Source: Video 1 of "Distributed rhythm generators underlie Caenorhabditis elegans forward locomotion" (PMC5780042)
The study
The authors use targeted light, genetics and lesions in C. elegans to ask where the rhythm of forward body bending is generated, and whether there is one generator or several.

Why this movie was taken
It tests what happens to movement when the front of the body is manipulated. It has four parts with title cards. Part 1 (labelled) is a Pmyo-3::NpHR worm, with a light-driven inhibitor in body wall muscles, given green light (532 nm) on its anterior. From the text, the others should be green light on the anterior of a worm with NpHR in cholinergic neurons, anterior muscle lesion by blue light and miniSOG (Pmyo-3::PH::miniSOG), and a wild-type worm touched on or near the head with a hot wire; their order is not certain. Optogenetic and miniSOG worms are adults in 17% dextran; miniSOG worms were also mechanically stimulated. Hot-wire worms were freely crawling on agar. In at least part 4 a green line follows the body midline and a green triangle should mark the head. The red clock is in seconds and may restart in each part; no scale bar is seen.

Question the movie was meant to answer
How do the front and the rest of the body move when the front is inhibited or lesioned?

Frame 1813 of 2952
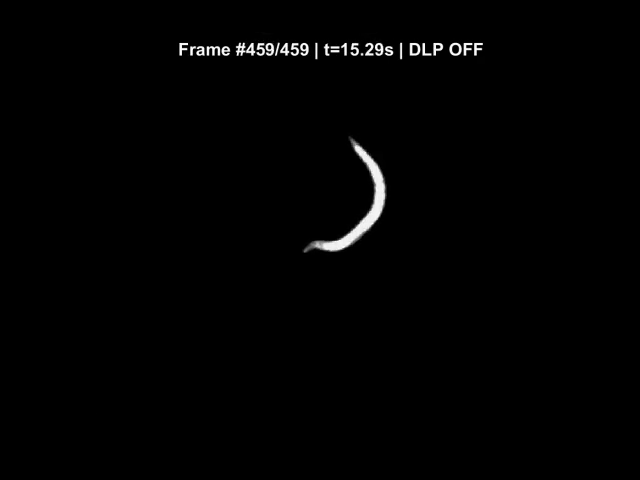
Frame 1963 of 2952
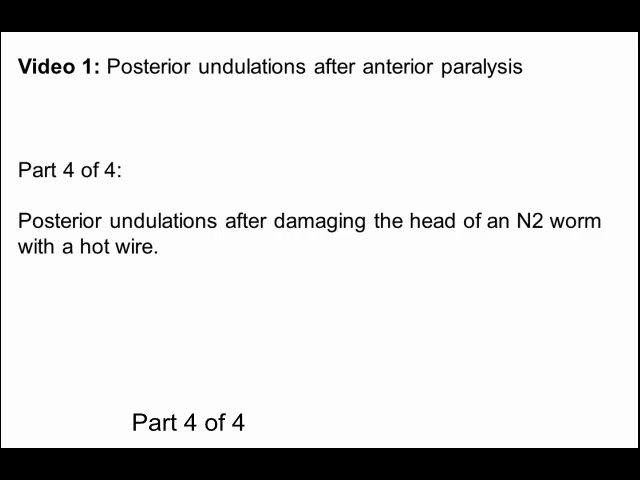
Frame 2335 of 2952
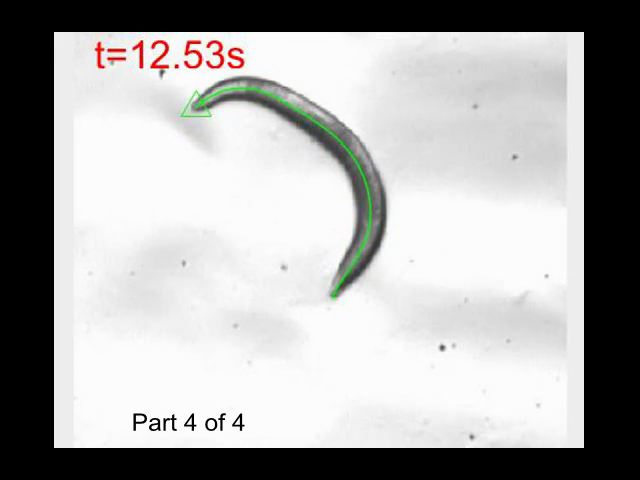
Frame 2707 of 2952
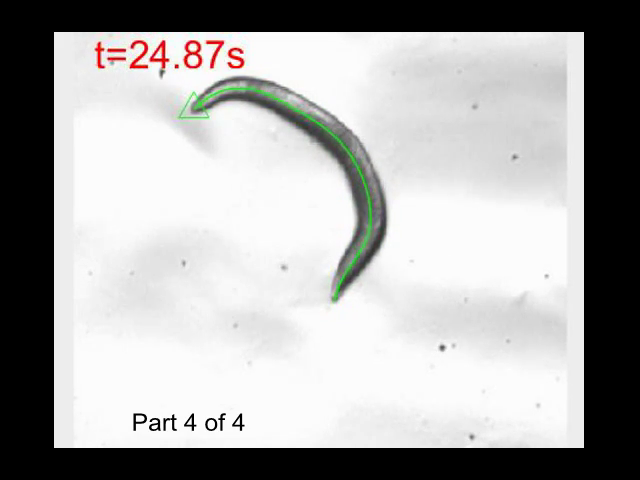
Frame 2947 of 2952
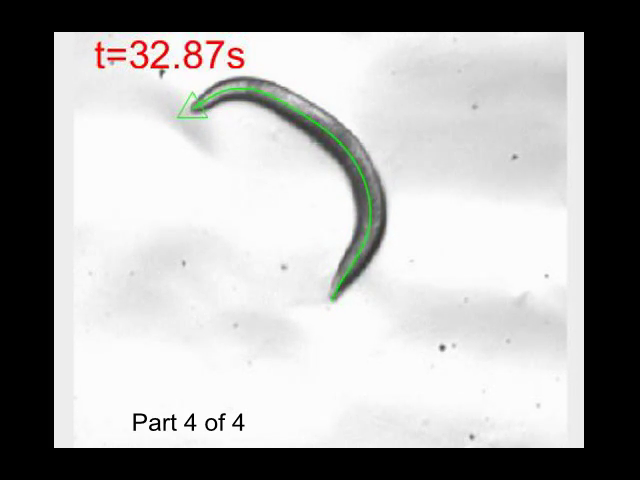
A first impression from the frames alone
Tiny waves travel slowly and have a short wavelength, unlike a scaled-down crawl. Seen: waves displace the body by only about 5-8% of its width, take about half a second to cover a tenth of the body and recur every 1.3-1.5 s. From those values the wavelength is roughly 0.26-0.3 body length. Established: intact crawling on agar has a clearly longer wavelength, well over half the body. Inference: without the head, neighbouring trunk segments may have a larger phase lag, as if several weakly coupled oscillators were exposed, or the waves may be another kind of body-wall activity. Small amplitude and tracking noise make the wave-speed estimate uncertain.

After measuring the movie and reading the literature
Head-burned worm sends tiny, closely spaced tail waves
In one head-burned worm on agar, bends of about a twentieth of the body width ran tailward through the rear body, spaced a little over a quarter of a body length apart, closer than in the other treated worms measured here; why is untested.

What is missing comes first: no intact or gently restrained worm on the same agar was filmed, and no muscle calcium was recorded. The cause of this wave is therefore untested, and the finding rests on one worm.

That worm, its head burned with a hot wire, lies almost motionless on agar in a wide C. Its front barely moves, yet its rear bends rhythmically. The first reader estimated tiny waves with a short wavelength from still frames. Pixel tracking confirms this. Both edges move together at seven of seven positions from 60 to 90% of the body, so this is mainly bending. Movement is 4-6% of body width there, slightly less than first thought, and recurs about every 1.45 s, some 22 times. It runs tailward, and one travelling mode explains over 90% of the variance.

Wavelength is 28-29% of body length from displacement, in six of six time windows, and 24-26% from curvature. Two results limit this. In the mid-body, where the wave is still growing, displacement gives 34-44%. The curvature fit also reads long waves too short; still, imposed waves of 65 or 100% never read below 47%. The authors' map of this worm shows the same stripes.

Other preparations have longer waves. Parts 1 and 2 give 0.9-1.4 body lengths over the whole body outside the light period, and Part 3, with anterior muscle killed, 0.8-1.3 in its rear. Three usable clips of nerve-cord-severed worms give 0.57-0.75. None has a hot-wire injury. Of the two other plotted hot-wire worms, one has about 0.5 and one about 0.3 by eye; the latter is slower and less clearly travelling.

Loss of the head exposing weakly coupled oscillators is possible but not shown: in these movies, anterior paralysis or cord cutting did not shorten waves this much. I lean towards a weak trunk rhythm in a body pinned by a rigid front and by agar, since load shortens worm waves. Against this, the rhythm is not slow, and the wave is far shorter than my background figure for crawling. Heat damage also remains possible; the worm looks stubby.

The paper plots this worm and reports its rhythm, but in passages searched does not measure its wavelength. What is left as new is that number. The decisive test is to glue the front half of uninjured worms on agar and in dextran, and record curvature and muscle calcium. A quarter-length wave on agar alone would favour mechanics.

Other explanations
1. Larger phase lag between weakly coupled trunk oscillators without head drive (about 25%). For: the paper shows several trunk units. Against: nerve-cord-severed worms, 3 of 3 usable Video 5 clips, give 0.57-0.75 L in the 30-60% window; Part 3 gives about 0.9 L. Medium and injury differ, and those values are from a different body window, so not excluded.
2. Heat injury itself, by contraction or damaged conduction (about 20%). Width/length about 0.09 (31/339 px) and about 0.7 mm by the printed scale bar look stubby; pre-injury length is unknown, and shortening alone would not shorten wavelength relative to length.
3. Tracking, compression or overlay artefact (under 3%): edges agree, shuffles and imposed waves reject it; the authors' map shows the stripes.
4. Peristalsis or defecation (under 3%): edges move together; the defecation cycle is far slower (established knowledge).
5. Backward-type wave: not supported, since travel is tailward.

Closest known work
Nearest opened: PMC4277086 (passages). Same: wavelength falls with mechanical load, and crawling waves are shorter than the body. Differs: intact whole-body gaits; its plotted crawling value was not read. Left as new: only a measured wavelength of about 0.25-0.29 L in the rear of one immobile, head-burned worm.
- PMC5780042 (source; passages and figures opened): same worm plotted, rhythm reported, wavelength not measured in passages read.
- PMC5780044 (passages opened): isolated motor neurons oscillate; shallow body bends after ablations. Differs: mainly A neurons and backward travel; no wavelength found in passages read.
- PMC7930185 (passages opened): cutting the cord by heat gives independent convulsions on either side; not short travelling waves.
- PMC8560089, PMC6173582 (not opened; listing only): locomotor rhythm and AS neurons.

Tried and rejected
- First segmentation caught the panel border; discarded.
- First synthetic test showed displacement phase fails for a large clamped wave, and the curvature fit read 65-100% as 47-50%. Repeating with full-curve curvature did not remove that bias; bounded displacement waves, which match the real constant-size motion better, are recovered correctly.
- Video 5: green-overlay tracking was corrupted near the head by the triangle. Part 4 was incoherent (0.52-0.61 L, 49-54% of variance) and is unused; tail-window fits reached 1.66 L or failed.
- Part 1 and 2 fits inside the illuminated zone are poor and unused. Their rear halves under light give 0.93-1.06 L.
- Eight searches found no report of this wavelength after head injury; they match only titles and abstracts of open papers.
- The call budget is used up, so no further movie, figure or test could be added at this check.

